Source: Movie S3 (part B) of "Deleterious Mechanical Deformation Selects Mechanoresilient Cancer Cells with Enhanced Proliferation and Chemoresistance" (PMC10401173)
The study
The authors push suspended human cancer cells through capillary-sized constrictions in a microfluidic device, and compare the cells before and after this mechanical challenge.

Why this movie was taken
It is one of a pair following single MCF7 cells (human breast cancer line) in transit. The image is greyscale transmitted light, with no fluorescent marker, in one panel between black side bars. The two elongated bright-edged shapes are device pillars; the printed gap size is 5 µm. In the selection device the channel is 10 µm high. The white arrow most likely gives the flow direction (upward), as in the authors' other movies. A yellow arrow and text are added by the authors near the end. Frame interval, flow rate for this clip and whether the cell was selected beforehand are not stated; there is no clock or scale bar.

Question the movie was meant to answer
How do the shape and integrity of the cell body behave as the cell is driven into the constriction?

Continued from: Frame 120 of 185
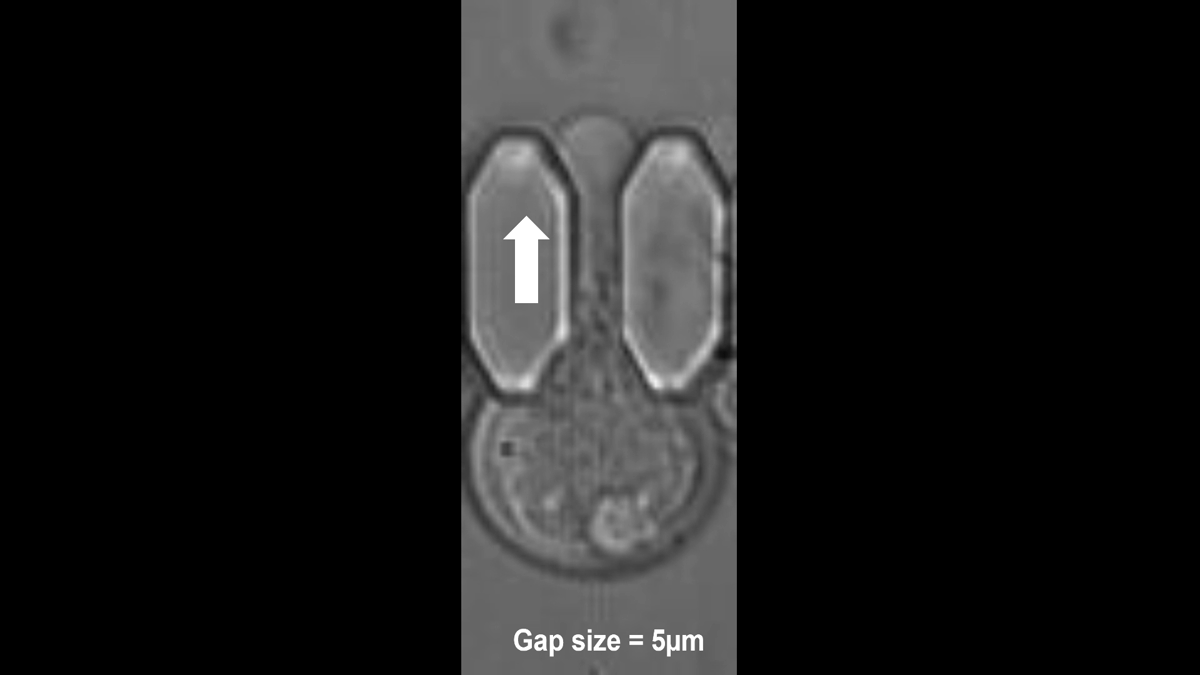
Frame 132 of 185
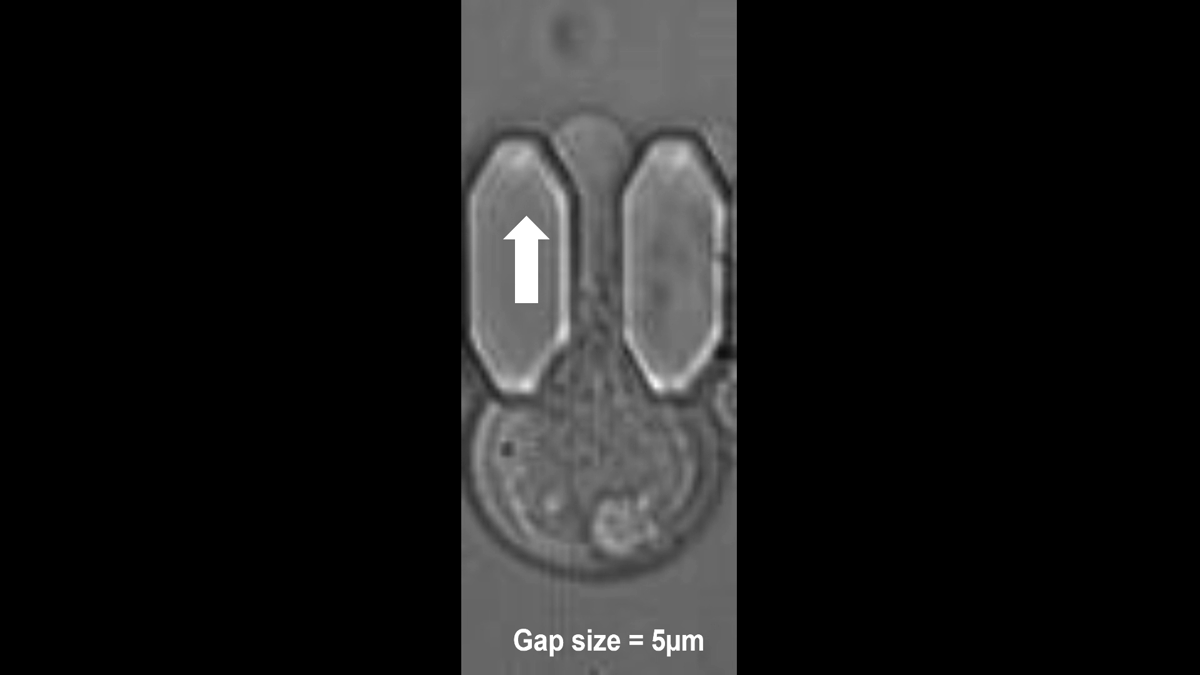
The cell's clear tip gives way a second time, and now it also swells slightly. At frames 121–122 the bulb tips again toward the arrow-marked pillar, opposite to the slight shared sway, its flanks shifting about 0.5 µm before it largely settles. With the tilt at frames 90–94, this makes two small moves in the same direction separated by a pause, so the tip is not simply swaying back and forth.

The neighbouring profile beside the opposite pillar shrinks back in the same two frames. That coincidence suggests a change in local flow or pressure acting on both, although a slipping contact cannot be excluded and one coincidence proves little. Active contraction is not required.

The bulb also becomes about 5% wider and its apex rises by about 0.1 µm, though its edge is harder to place where it now meets the pillar. Some cytosol has probably entered it. The granules in the gap edge forward by less than 0.1 µm and still end midway, and the rear cluster keeps its place, so clear fluid appears to move into the tip more readily than organelles do. The cell's outline remains continuous.

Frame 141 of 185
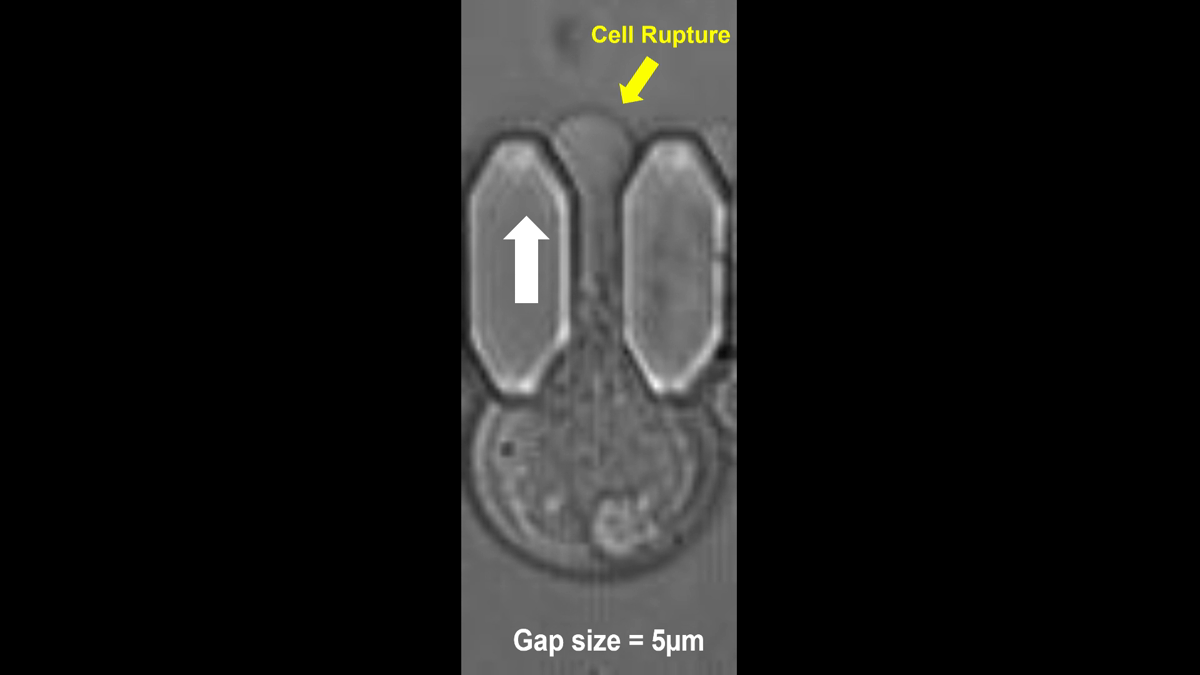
The cell is now marked by the authors as rupturing at its leading bulb, but a break is not yet visible. On the shoulder near their arrow, facing the pillar opposite the flow arrow, the bulb's rounded edge is still traceable and has not moved. The bulb widens only slightly, by 0.1–0.2 µm, on its other side, toward the arrow-marked pillar. It keeps its contrast against the medium, with no collapse or expelled material, so the label may anticipate the event or mark a tear too small to resolve.

The location makes mechanical sense: beyond the gap, the pillars no longer support the bulb's front. If it is a bleb with little cortex, its membrane would carry most of the pressure difference. Lipid bilayers tear after only about 2–4% of area stretch, whereas whole plasma membranes can first draw on large folded or tubular reserves [PMC8564416]. A bulb that slowly widens may be using up such reserves, but nothing here reports membrane tension. The granular interior and rear cluster do not jump, so any leak has not visibly released the held body.

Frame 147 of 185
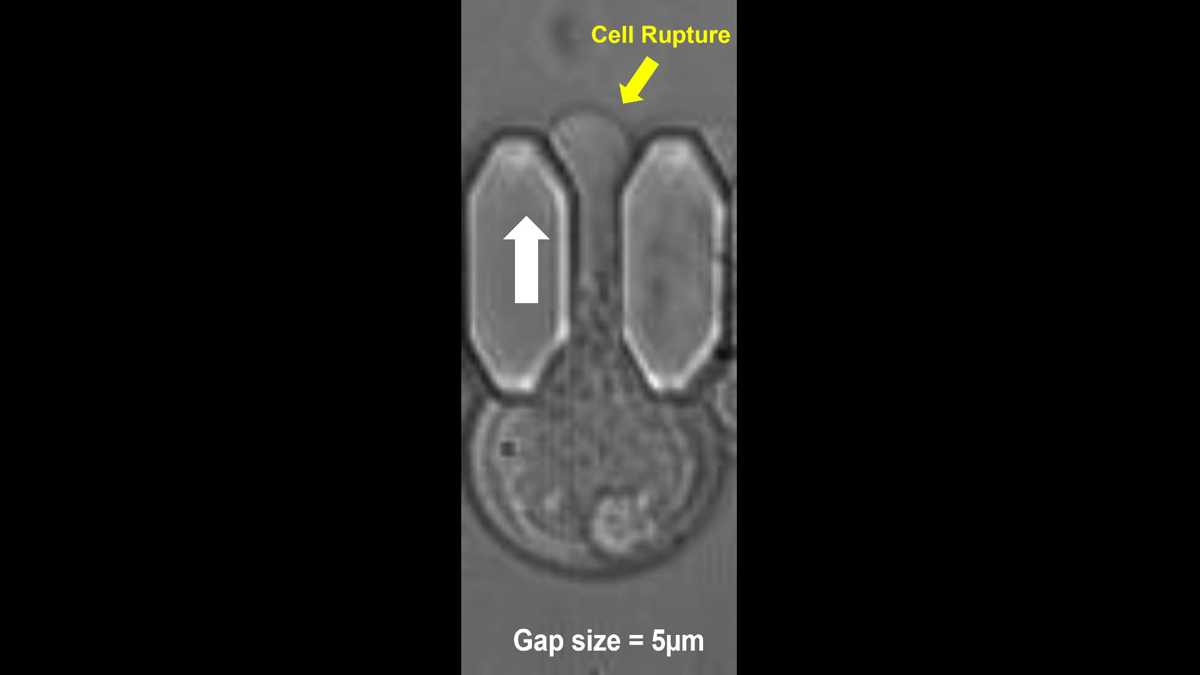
The cell still holds together visibly despite the rupture label: its leading bulb neither collapses nor expels material, and its upward and sideways shift is mostly sway shared with the pillars. The marked shoulder forms neither a bulge nor a gap, and the bulb's width stays within about 0.1 µm.

A wide tear would be expected to vent the pressurised cytosol, let the bulb slacken, and erase its faint contrast with the medium as contents mix. Here the bulb remains rounded and its contrast has not weakened, so any opening must be small, brief, or still to come. Many cells reseal small membrane wounds through calcium-triggered vesicle fusion [PMC9970828], but nothing here shows that repair.

The granular cytoplasm still ends midway along the gap, with its granules in nearly the same places and the rear cluster unmoved. The held interior has therefore not been released toward the tip.

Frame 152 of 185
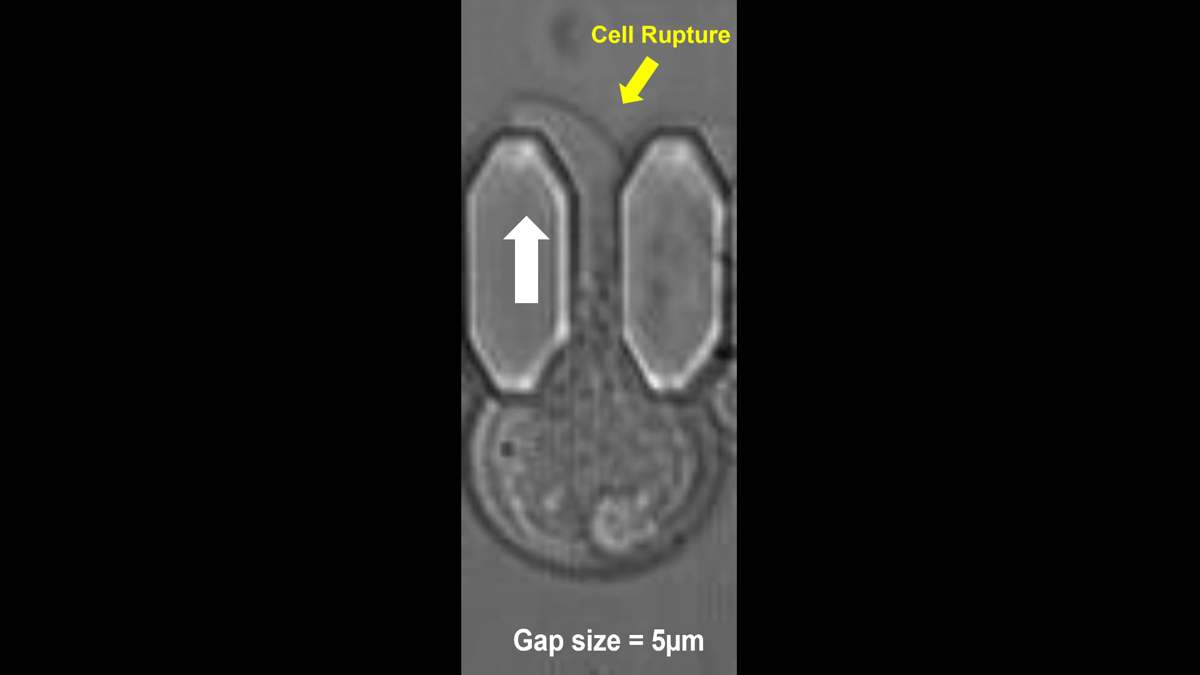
The cell's leading bulb now gives way: within a few frames it loses its rounded dome and spills sideways over the downstream end of the arrow-marked pillar. The change is small until about frame 149, then accelerates. By frame 152 the far end of the clear material is faint and has no traceable closed edge, while the side facing the other pillar keeps a smooth, sloping outline.

This fits the authors' rupture label: a tear would let pressurised cytosol escape as a plume and mix with medium, weakening its contrast. An intact, thin-walled bleb sliding over the pillar remains possible, since no membrane or leakage marker is present.

My earlier placing of the likely tear at the marked shoulder now looks doubtful, because material moves away from it. The earlier tilts toward this pillar may have been precursors.

The granular front, rear width and coarse cluster barely change, so the failure is so far confined to the organelle-poor tip and has not released the held interior.

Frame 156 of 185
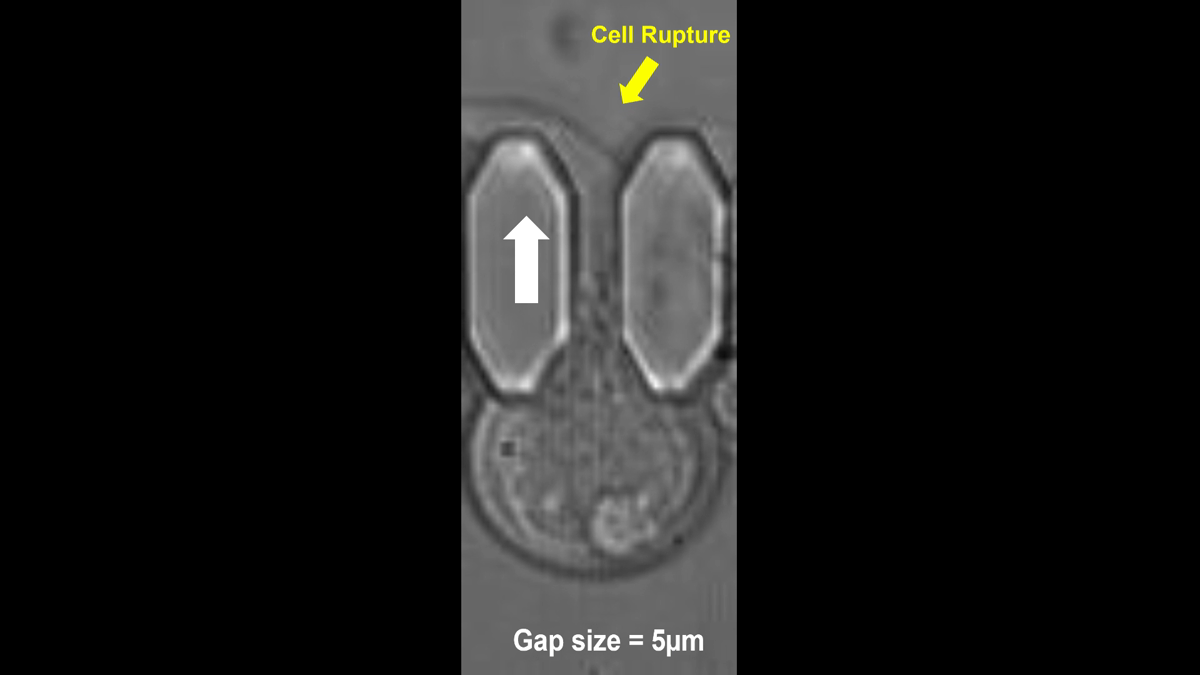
The cell's clear tip keeps failing, and fast: over four frames the escaping material runs sideways across the downstream end of the arrow-marked pillar, passes its far shoulder and leaves the view by frame 155. Meanwhile the outline sinks near the gap exit, so the dome is emptying into a long, low stream rather than simply growing. This probably marks pressure release from the bulb.

The stream's upper boundary stays smooth and traceable, so my reading of an open far end at frame 152 was too strong. A cytosol plume could keep such an edge, because microchannel flow is laminar and proteins diffuse slowly, but so could stretched membrane. The sideways path suggests a crossflow, perhaps because the cell plugs its own gap.

The granular front, rear width and coarse cluster hold their places. Any contribution from the body is too small to see, so the organelle-rich interior still seems mechanically separate from the failing tip.

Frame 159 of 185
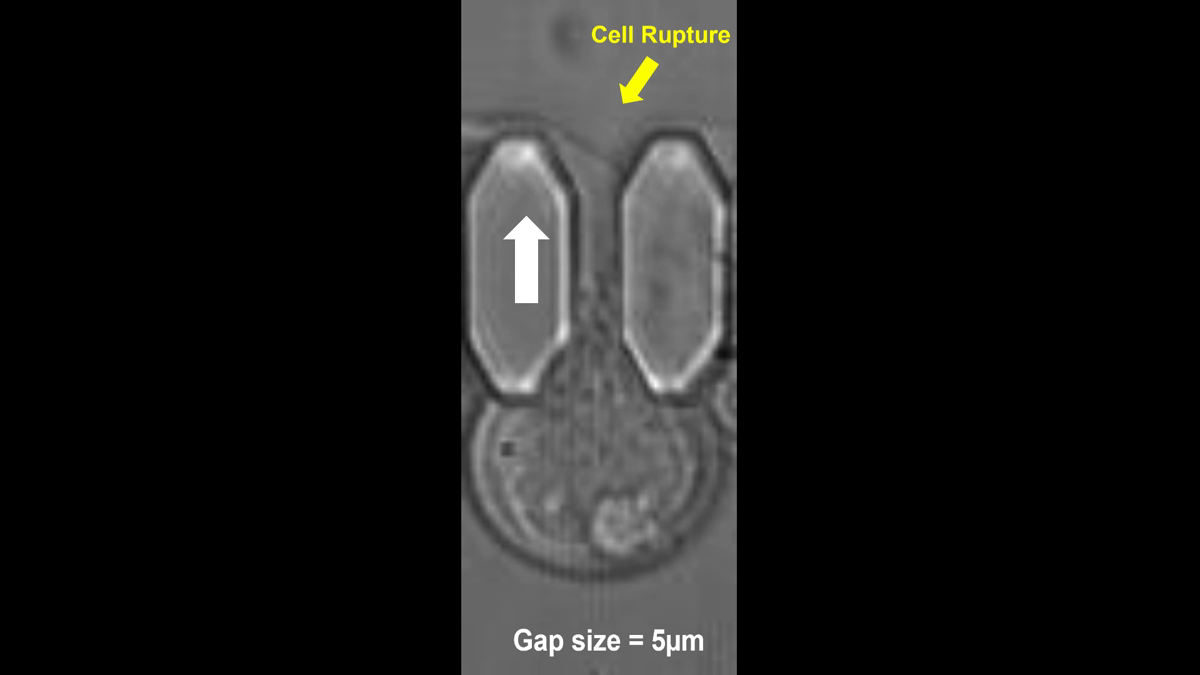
The cell's tip continues to empty, and the stream of clear material thins frame by frame. Its upper boundary sinks toward the downstream end of the arrow-marked pillar, leaving a narrow layer that still reaches out of view. Near the gap exit, the former dome is now a shallow slope that still meets the opposite pillar at about the same place.

This probably means material is leaving faster than the gap resupplies it. In laminar flow, a released stream narrows as its share of the total flow falls, so a waning cytosol leak would thin like this. Membrane being drawn out and flattened by the surrounding flow remains possible, because a sharp boundary persists and no open tear is visible.

The rear keeps its width, its coarse cluster stays put, and the granular front shows no clear advance. The loss therefore seems to come mainly from the bulb, and the depressurising tip has not pulled the held interior forward.

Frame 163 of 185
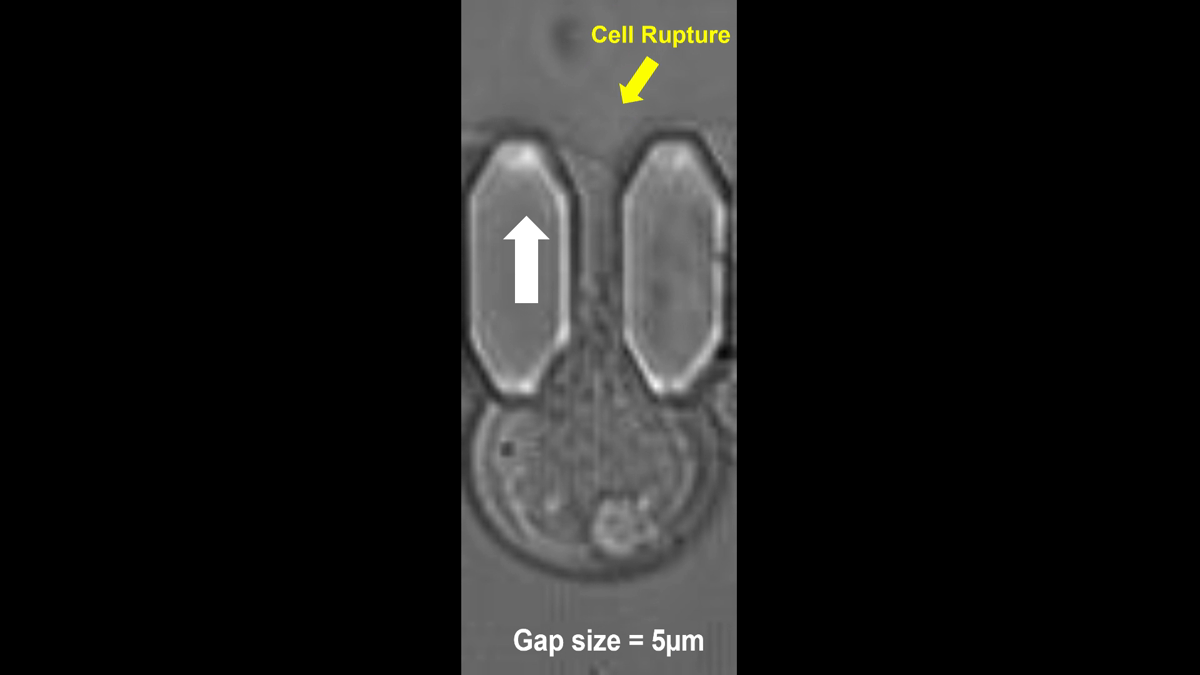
The cell's leak is running down: the clear material now barely leaves the gap. Its boundary sinks onto the downstream end of the arrow-marked pillar, mostly by frame 161. By frame 163 it is a faint, low line slanting between the tapered pillar faces. A thin layer still hugs the end of the arrow-marked pillar, leading to the faint band that remains beyond it.

The bulb has probably lost most of its excess pressure and volume. The low boundary could be collapsed membrane spanning the gap, perhaps with a small or partly closed tear, or only the edge of slowly seeping cytosol meeting the medium; the thin layer downstream fits a leak that has slowed rather than stopped. A smooth boundary alone is not proof of resealing. Retraction of an intact bleb is also possible, but the earlier sideways stream and its thinning fit loss of fluid better.

The granular front, rear width and coarse cluster do not visibly change. Losing the tip has therefore neither drawn the organelle-rich interior forward nor let the body lurch ahead, which supports the interior being held independently of the bulb's pressure.

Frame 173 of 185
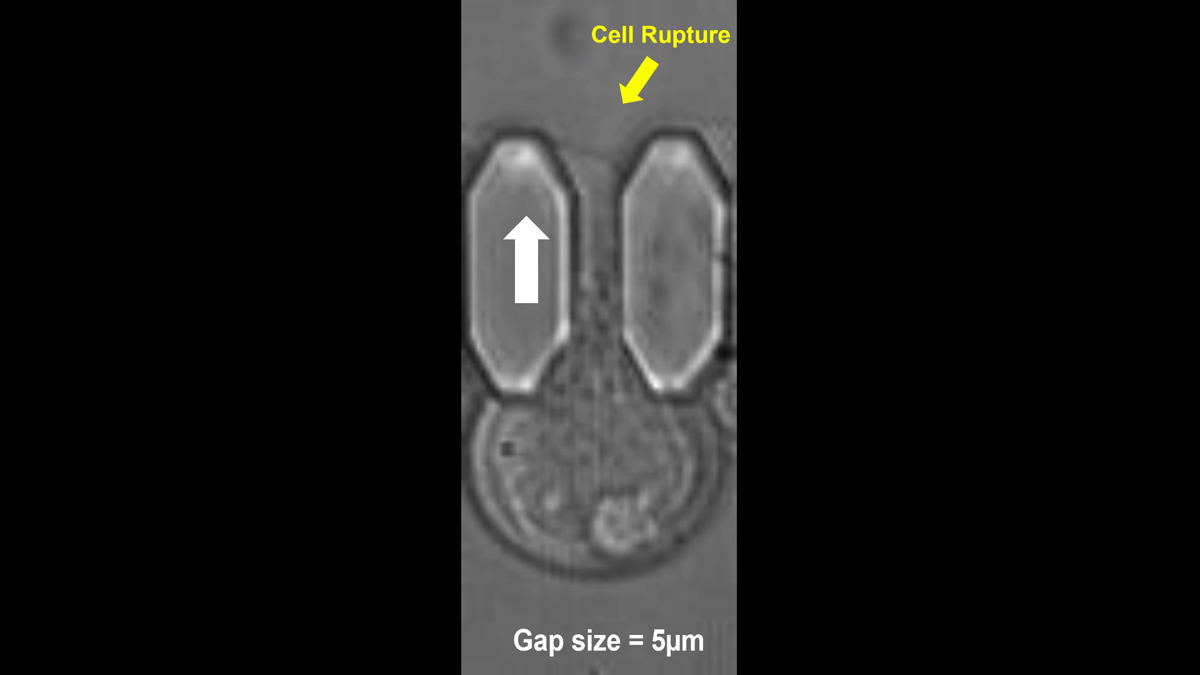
The cell's tip has stopped collapsing and settled into a new, lower steady state. The faint slanting boundary between the tapered pillar faces keeps its place to within about 0.1 µm, and no new stream leaves it. The band beyond the arrow-marked pillar and the thin layer over that pillar's end fade gradually and are not quite gone at frame 173. Slow fading in place fits a waning leak or released cytosol being washed away better than an intact bleb being reeled back.

A steady boundary without a fresh plume makes a largely closed tip more likely, perhaps resealed or with the tear partly plugged. The lingering layer could equally be slow seepage, so resealing remains a guess.

The granules in the gap keep nearly the same arrangement, and the rear width and coarse cluster are unchanged, so losing the bulb has not made the body visibly deflate. In other cells, a local pressure release left the rest of the cell pressurised for minutes, because cytosol moves slowly through the cytoskeletal mesh and water crosses the membrane [PMC13008352]. A crowded or mesh-bound interior could protect this body in the same way.

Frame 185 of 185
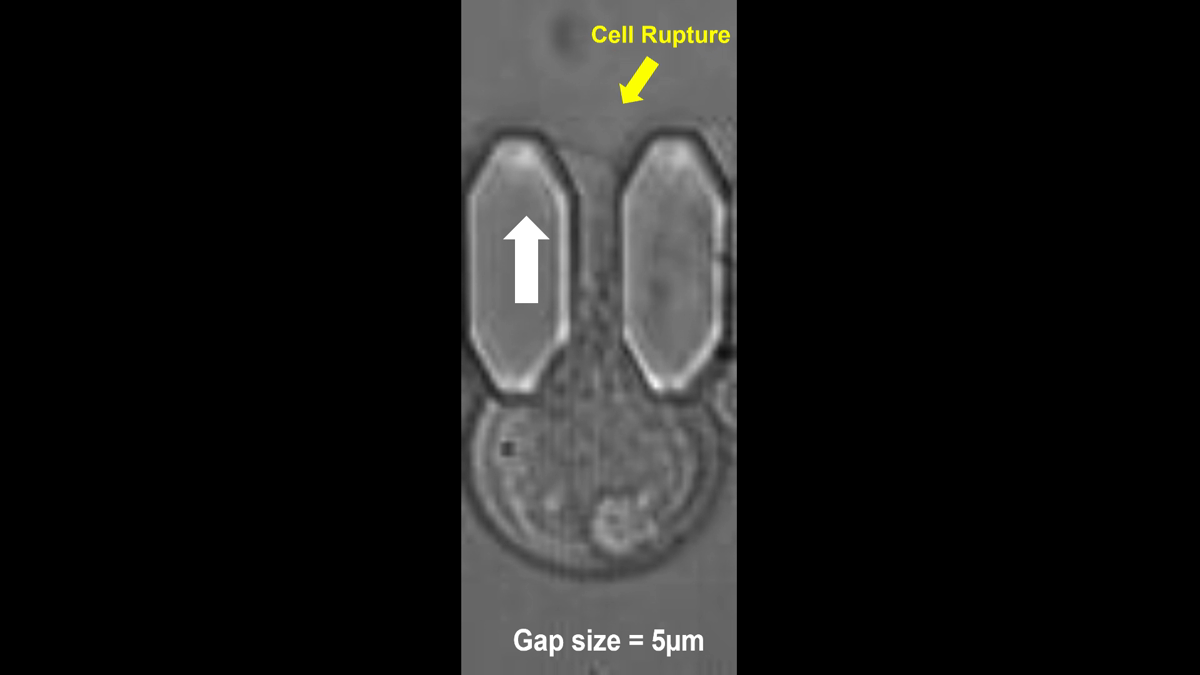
The cell ends the clip still held in the gap, in the lower steady state it reached after its tip failed. The faint boundary stays between the tapered pillar faces without refilling into a dome or releasing another visible stream, and the last traces over and beyond the arrow-marked pillar nearly clear. The granules keep nearly the same arrangement.

A freely open tear under continued pressure would be expected to keep draining the cell, so the stable boundary and body fit a leak that has become small or stopped, through resealing, plugging or a fall in driving pressure. A large fall in pressure is less likely, because the body keeps creeping: since the clip began, the granules in the gap have advanced about 0.3 µm and the rear edge about half as much, with no jump or halt at the rupture. Slow seepage of clear cytosol would be hard to see here, and without a dye neither membrane closure nor survival can be judged.

Over the whole clip, failure was local: the organelle-poor tip gave way while the granular body kept its shape, probably held by crowding or a cytoskeletal mesh. The cell has not passed through the gap by the last frame.

